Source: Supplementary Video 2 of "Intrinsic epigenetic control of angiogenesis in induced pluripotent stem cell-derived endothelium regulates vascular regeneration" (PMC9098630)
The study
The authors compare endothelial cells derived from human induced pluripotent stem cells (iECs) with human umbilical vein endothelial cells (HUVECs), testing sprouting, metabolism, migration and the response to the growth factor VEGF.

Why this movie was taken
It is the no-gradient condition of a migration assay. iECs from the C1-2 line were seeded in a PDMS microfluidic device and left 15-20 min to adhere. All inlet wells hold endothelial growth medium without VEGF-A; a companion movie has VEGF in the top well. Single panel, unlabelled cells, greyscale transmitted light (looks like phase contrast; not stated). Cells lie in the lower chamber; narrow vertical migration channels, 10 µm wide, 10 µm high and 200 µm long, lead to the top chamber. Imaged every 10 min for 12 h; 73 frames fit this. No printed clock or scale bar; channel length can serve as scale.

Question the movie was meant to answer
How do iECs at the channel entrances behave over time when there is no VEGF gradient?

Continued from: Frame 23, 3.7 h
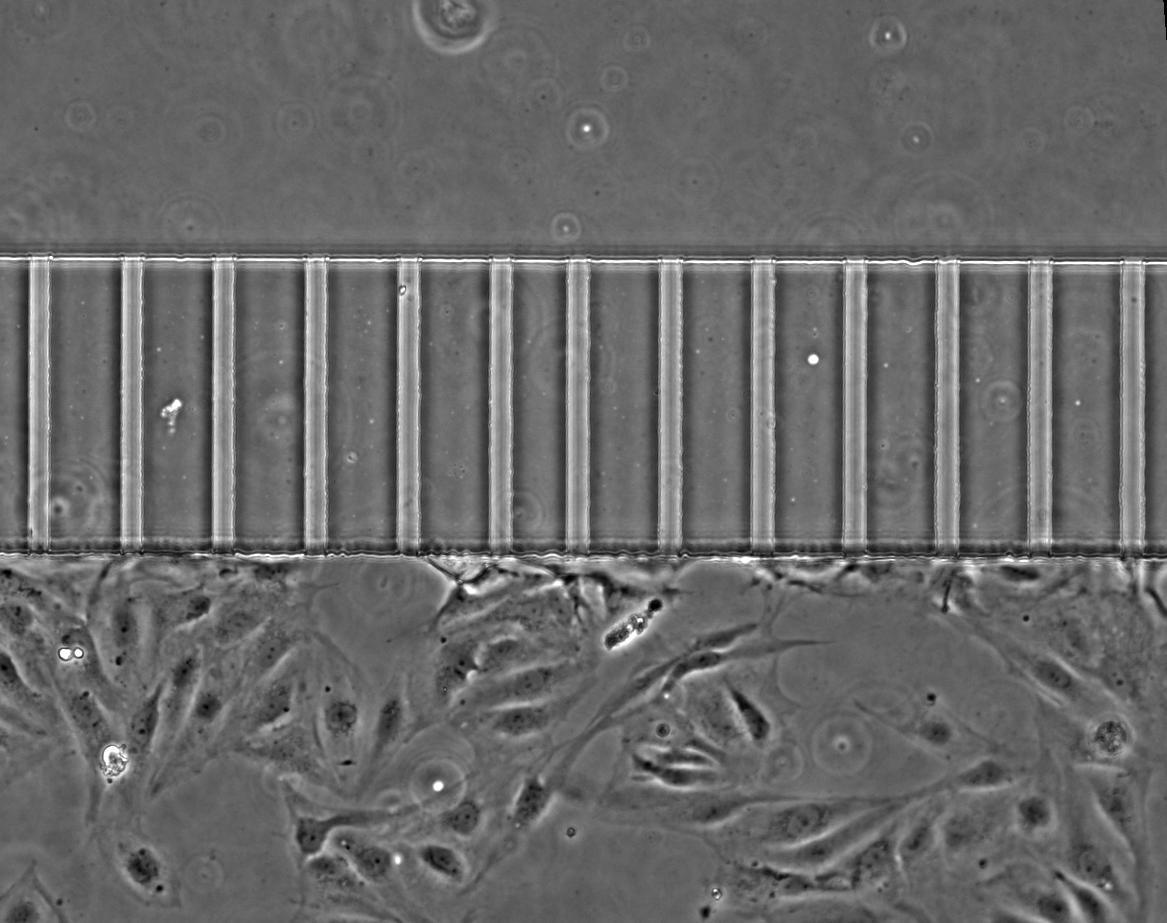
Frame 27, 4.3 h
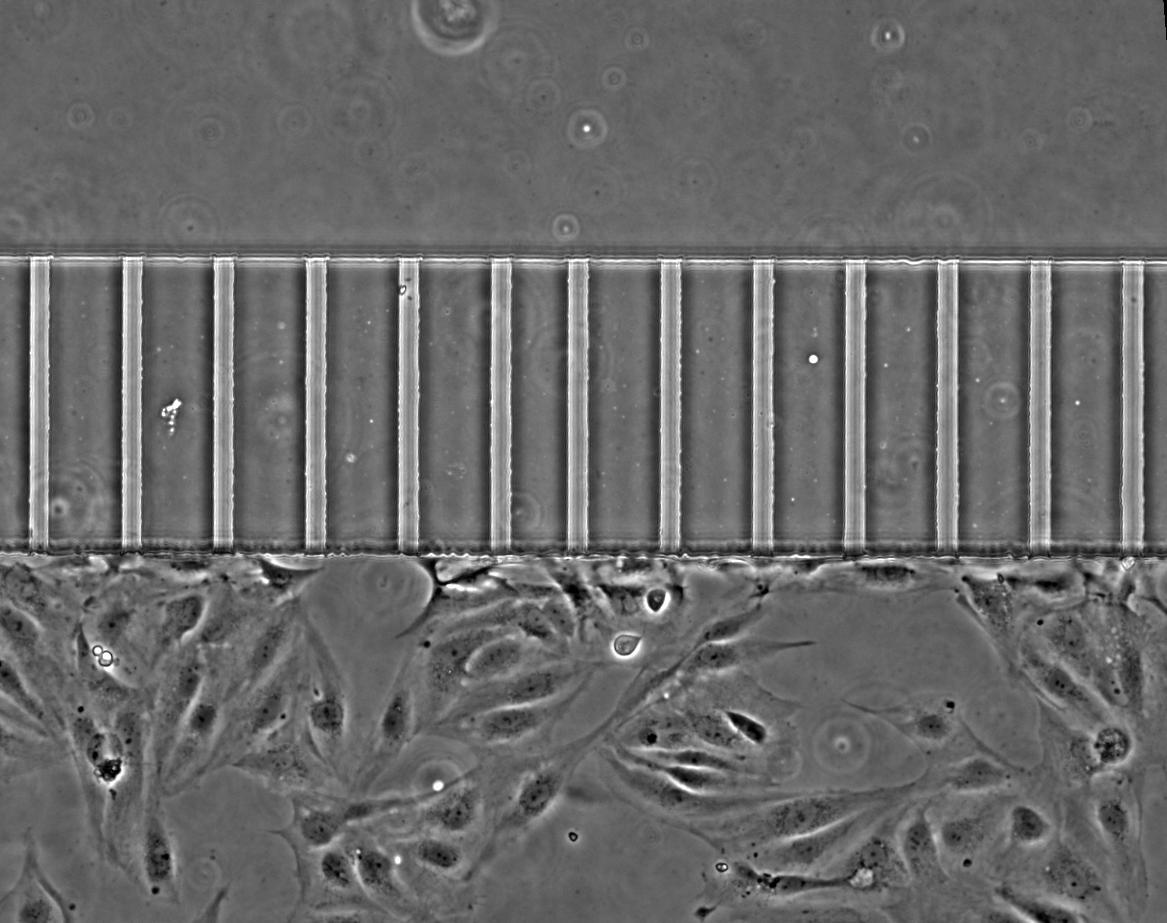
The dying cells go from blebbing to breaking down, and no process clearly occupies a channel. In the left-hand group, the blebbed cell abruptly loses its bright, refractile look by 4.0 h, leaving a dark, clumped remnant beside a pale balloon. Its membrane probably became leaky, as in secondary necrosis when apoptotic cells are not cleared. The two spheres near the first channel also fade toward hollow-looking rings by 4.3 h. Near the eighth channel, the elongated body separates into two rounded bodies by 4.0 h; given its earlier collapse, fragmentation is likelier than division.

The living cells keep remodelling. Beside the bare gap, one narrows its lamella into a spindle and a wall cell crumples near the fourth channel, while a smooth, concave edge at the fifth suggests tension between adhesions. The tapered cell outside the eleventh channel draws back further. The vacuolated sphere on the right stays round, with a flat cell beginning to show beside it, so it has still not spread.

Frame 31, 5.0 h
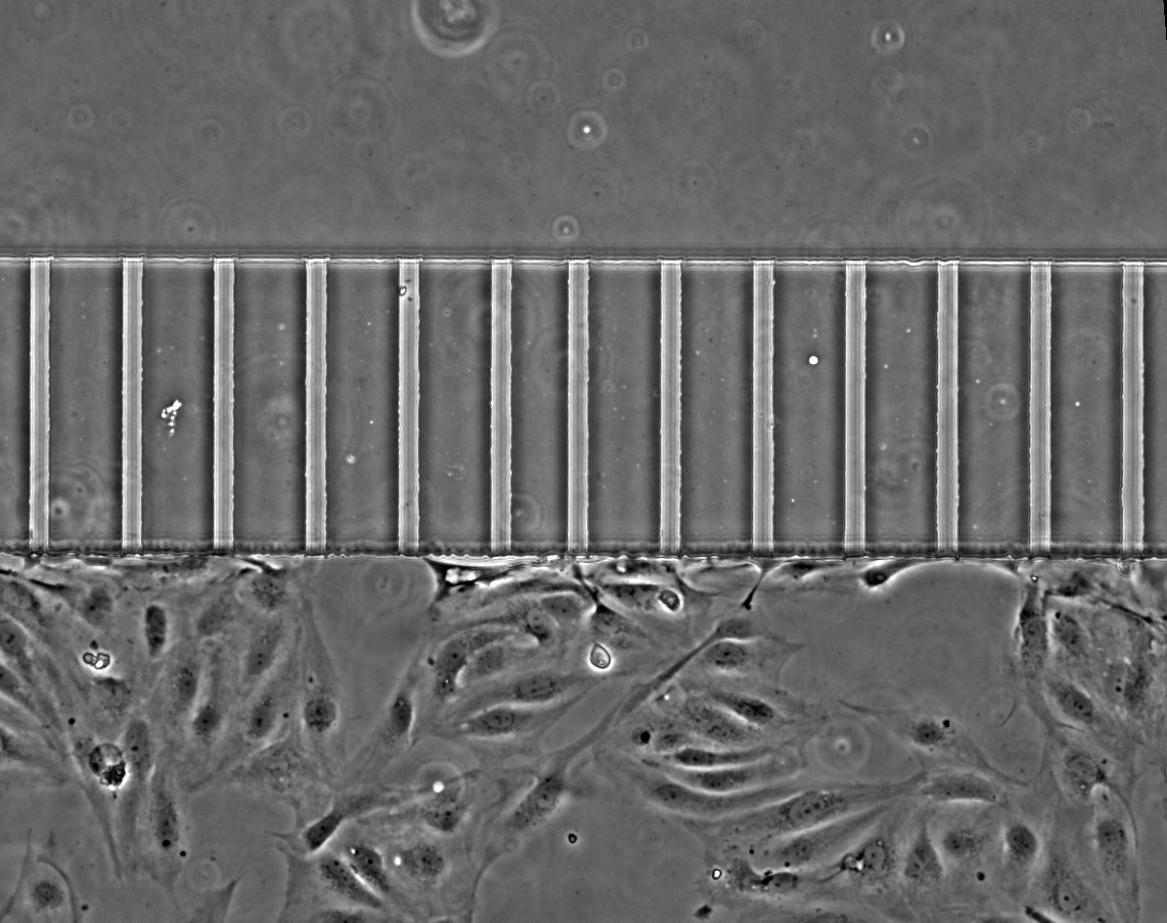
The cells at the wall are losing ground between channels, and no process or cell body clearly occupies one. The right-hand group's leading cell draws in from near the eleventh channel to a compact column by 4.5 h, below the twelfth by 5.0 h, and the flat wall cell beyond the tenth rounds into a dark knob. The bare substrate between them widens under a smooth, concave edge, as expected when actomyosin tension pulls between a few remaining adhesions. Outside the ninth, the link between a wall process and the diagonal cell chain thins and parts by about 4.8 h, leaving a dark stalk hanging from the wall.

Farther back, cells keep spreading. A spindle facing the gap shortens its long tip and broadens into a lamella, and the bright-edged cell in the middle group flattens. The vacuolated sphere drifts along its neighbours and vanishes within one 10-minute step, by 4.8 h. The flat, granular cell left there already lay beside it with its own nucleus by 4.5 h, so the sphere probably detached rather than spreading. The two bodies from near the eighth channel move apart and stay round.

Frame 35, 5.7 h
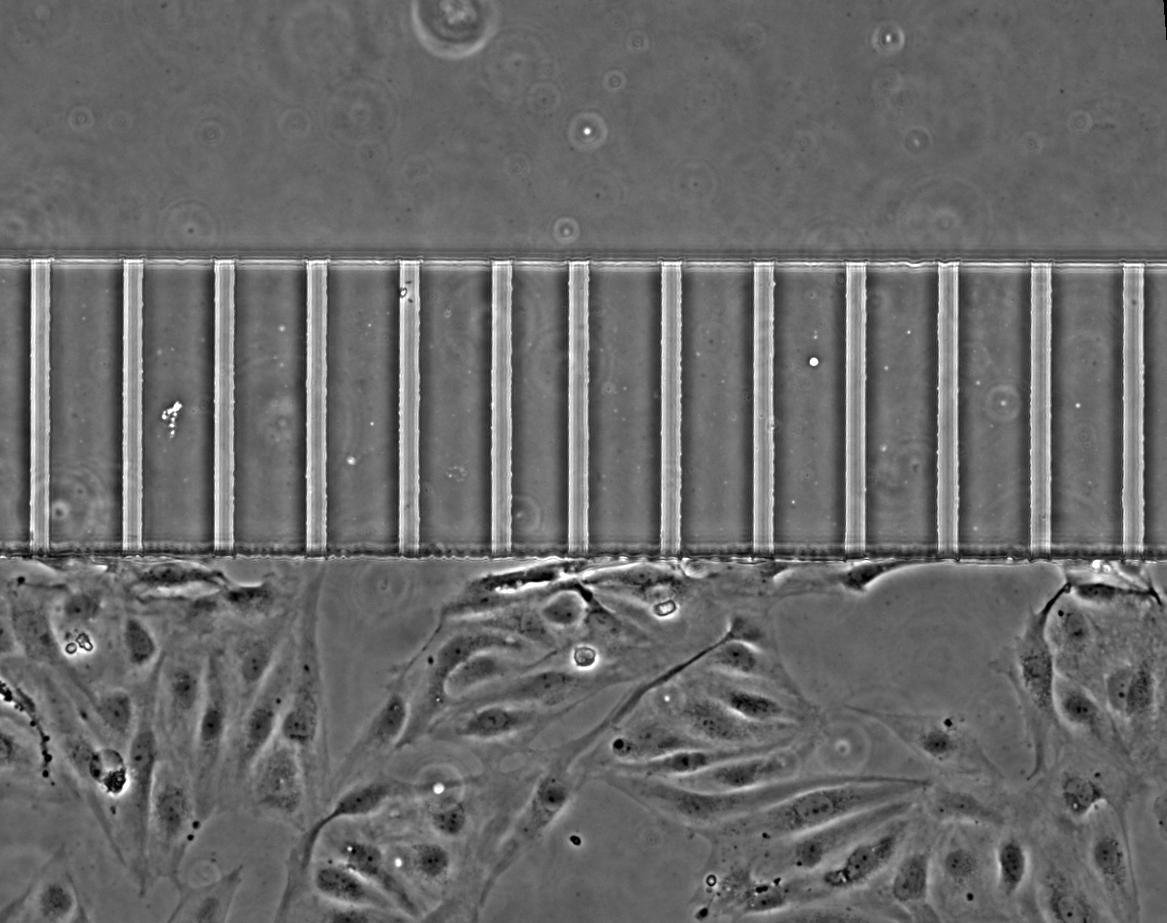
The cells on either side of the bare gap respond in opposite ways: one front breaks loose while the other grows back to the wall. The cell stretched to a foot beside the fifth channel loses that anchor within 10 minutes, by 5.2 h, and its edge recoils toward the sixth. Such speed fits the release of a contact under actomyosin tension, as the earlier concave edge suggested. On the opposite side, a cell lengthens a slim lamella more gradually along the gap, and by 5.7 h it reaches the wall at the fourth channel's mouth. Contact guidance or free space could explain this without VEGF, and it does not clearly enter.

The wall cells near the third channel pull back into thick spindles. The dark stalk outside the ninth is lost by 5.3 h, and the right-hand leader's wall contact shifts past the twelfth by 5.7 h. The compact cell in the lower middle elongates, its nucleus moving away from a thinning tail, as in directed migration.

At the far left, a string of dark beads appears along a spread cell's margin by 5.7 h, where none was 10 minutes earlier. This is probably another collapse beginning, because the body near the eighth channel also started as a dark, beaded strand. The two bodies there still do not spread, favouring death.

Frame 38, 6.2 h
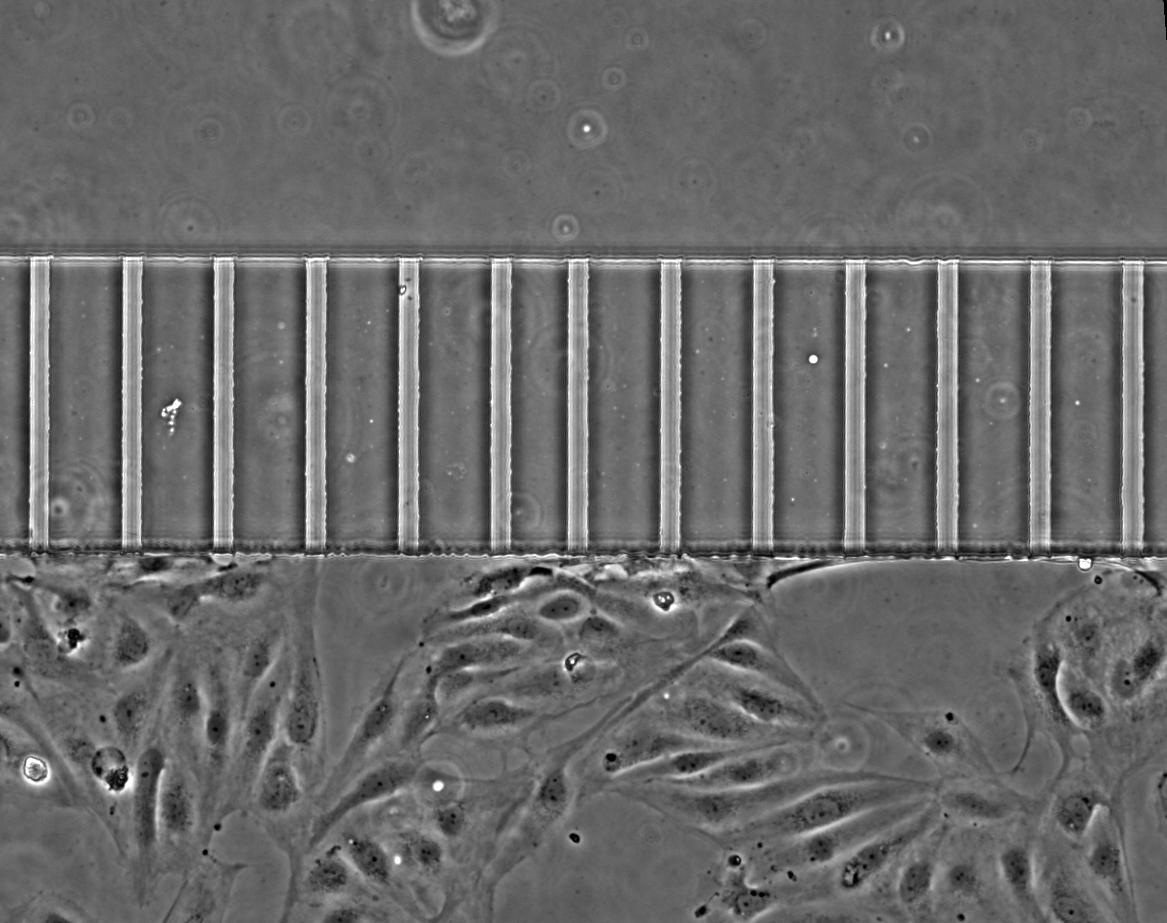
The two fronts around the right-hand bare area give up wall contacts, so the opening widens while the channels stay empty. The dark knob near the tenth channel draws back, and by 6.2 h that cell is a thin, tapered edge ending near the ninth. The right-hand leader also lets go near the twelfth, and its group takes on a rounded margin. Actomyosin tension shared through cell-cell contacts probably outpulls the remaining wall adhesions. A bright body left at the wall there could be a torn fragment or a blebbing cell.

Other cells hold or spread: the lamella at the fourth channel keeps its contact but does not clearly enter, while a spindle near the third flattens again. The taut diagonal cell broadens and pales, as if tension eased.

One of the two refractile bodies near the eighth channel becomes a dark remnant beside a pale balloon by 5.8 h, and the spheres near the first turn dark by 6.2 h, supporting death with late membrane failure. At the far left, the beaded string gathers into clumps by 5.8 h and a granular, bright round body by 6.0 h, so this cell most likely collapsed in place and is dying.

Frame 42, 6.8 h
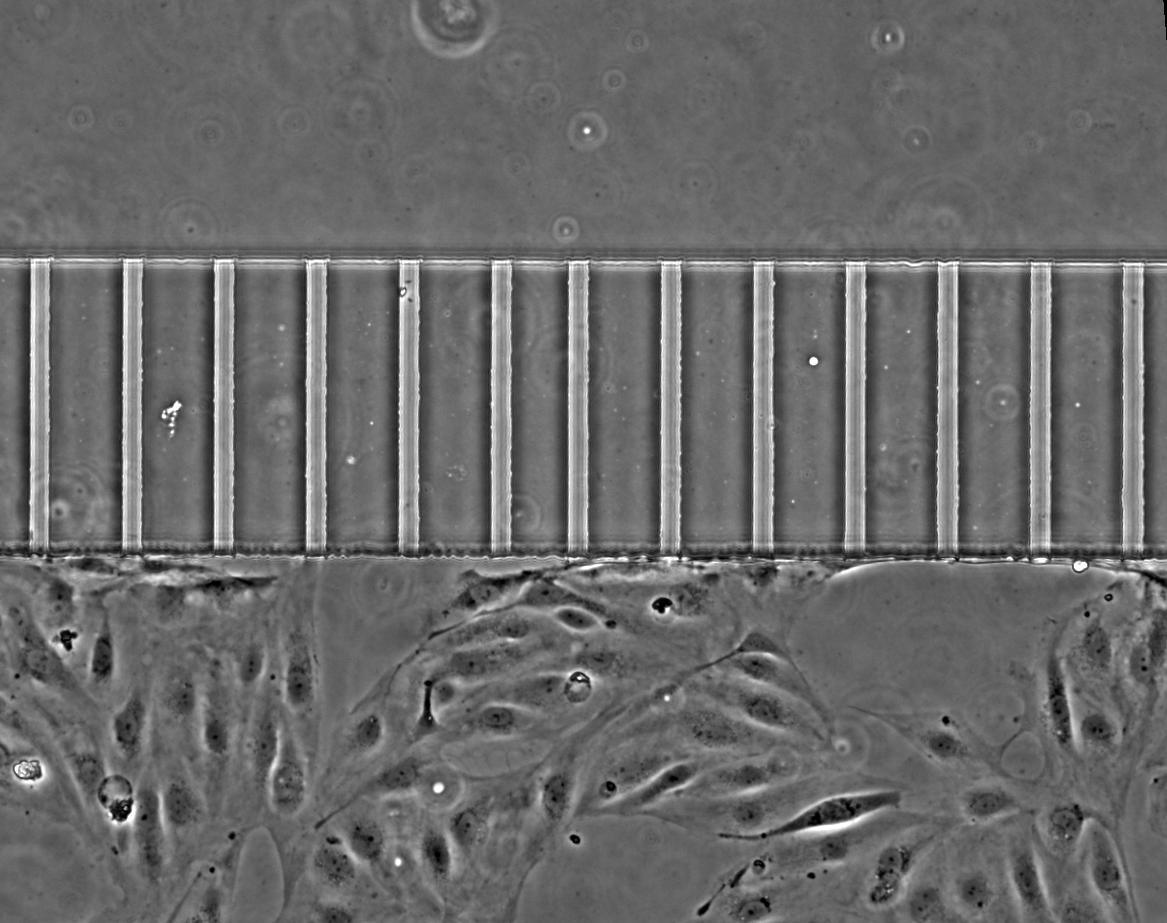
The left-hand group is organising along the barrier rather than through it. Its wall cells thicken by 6.3 h, and by 6.5 h a slender process runs beside the wall from the second channel past the third. Wall contact is probably guiding them across the openings. In the cell holding the fourth channel's mouth, the nucleus moves roughly 20 µm toward the wall, so the body is now following its lamella, but neither clearly enters.

Around the right-hand bare area, the tapered edge near the ninth channel flattens and its margin spreads back toward the tenth. The opposite group loses its rounded outline, consistent with relaxing tension.

Two cells farther back contract: one below the fifth channel becomes a dark stalk, and another in the lower middle thickens into a bright-edged spindle by 6.8 h. Migration or death could follow. The far-left body stays bright and grows lobed without re-spreading, favouring blebbing death. The second body near the eighth channel darkens by 6.3 h, completing the same breakdown as its partner.

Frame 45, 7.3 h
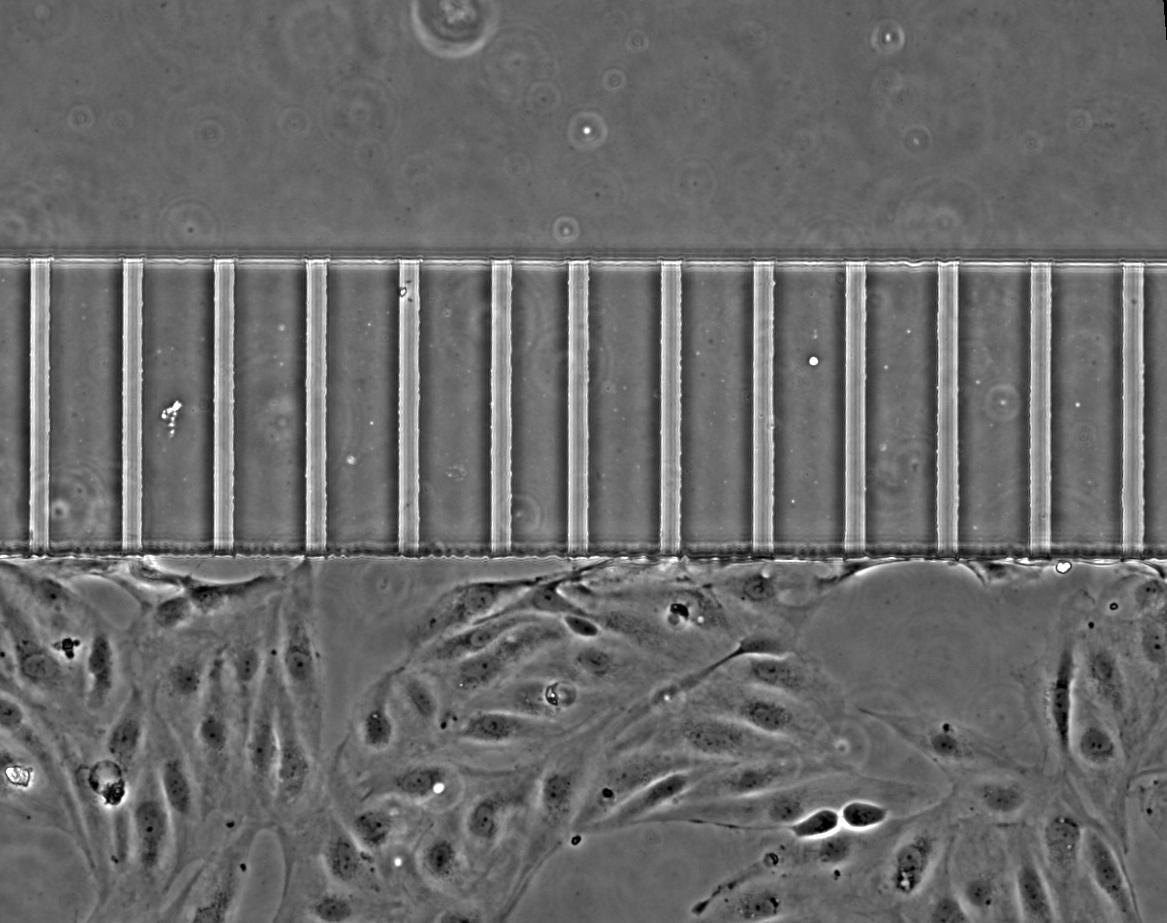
One cell now divides, the clearest division so far: the thickened, bright-edged spindle in the lower middle holds its shape through 7.2 h, then by 7.3 h has become two bright-edged bodies end to end, with a thin process still trailing. Two intact, similar-sized bodies without blebs fit daughters after cytokinesis, so its contraction at 6.8 h was probably preparation for mitosis rather than death. It stayed elongated, perhaps because some adhesions persisted. Proliferation therefore continues without added VEGF-A.

Along the left-hand wall, the cells lying across the second and third channels draw away from the barrier. By 7.3 h two nuclei sit below a smooth, concave edge stretched toward the fourth channel, and a second hole opens behind them. Tension probably outpulled the wall contacts between the remaining anchors. The cell at the fourth channel keeps a pointed contact but does not clearly enter.

The dark stalk below the fifth channel disappears by 7.2 h; re-spreading or detachment could explain this. No channel is clearly occupied.

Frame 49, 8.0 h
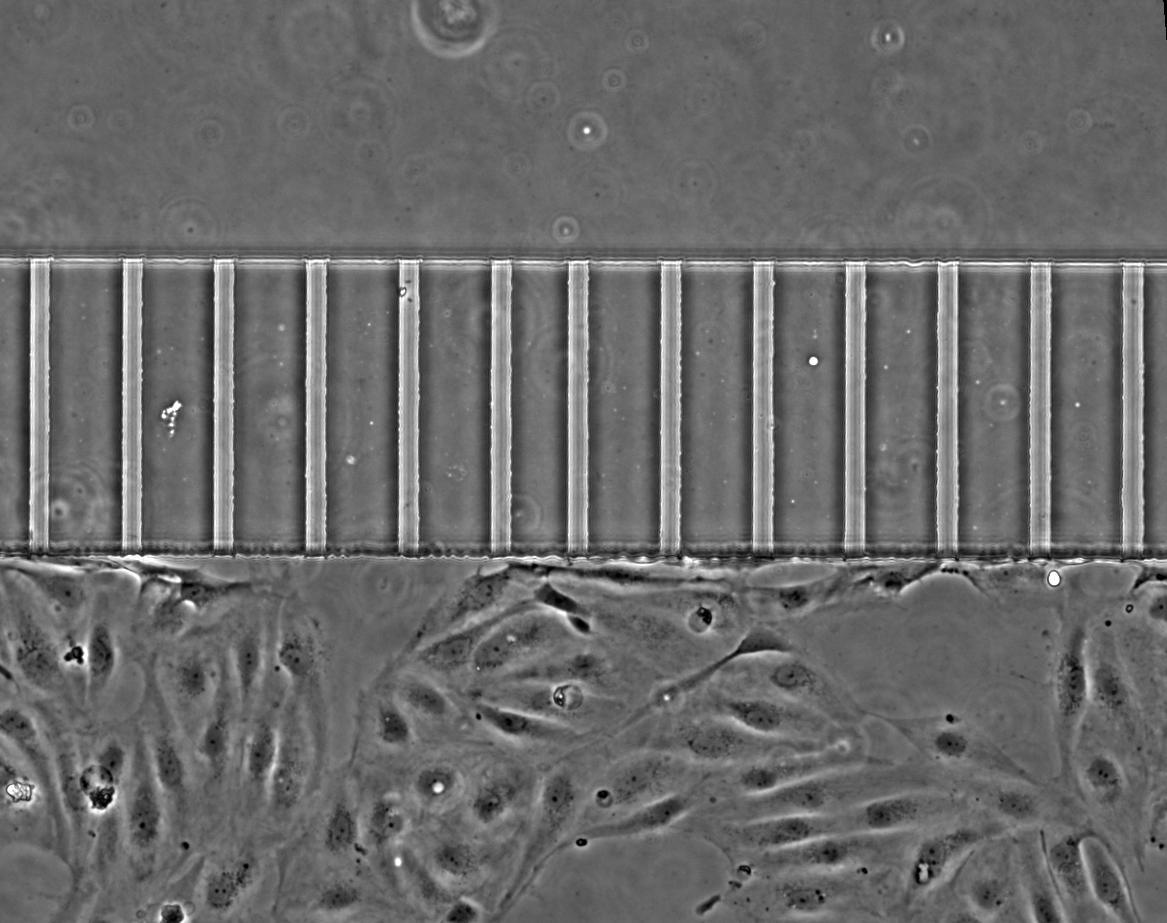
The newly divided cell finishes its cycle by re-spreading: by 7.5 h the two bright-edged bodies have flattened into neighbouring cells that remain attached through 8.0 h, supporting division over death. As cells leave mitosis, cortical tension normally falls and integrin adhesions rebuild, which fits flattening within about 10 minutes.

At the barrier, the left-hand group loses its last foothold at the fourth channel. The pointed cell contact is still there at 7.7 h, slips by 7.8 h and is gone by 8.0 h, leaving a blunt edge, while the nucleus stays about the same distance from the wall. The dark wall cell bunches toward the third channel, so shared actomyosin tension probably outpulled these adhesions. Farther back, cells spread over the hole in the lower left.

Other wall cells gain ground sideways: a slim dark process stretches along the wall from the sixth toward the eighth channel, and a cell body settles between the tenth and eleventh. Wall guidance again favours travel across the openings, and no channel is clearly occupied.

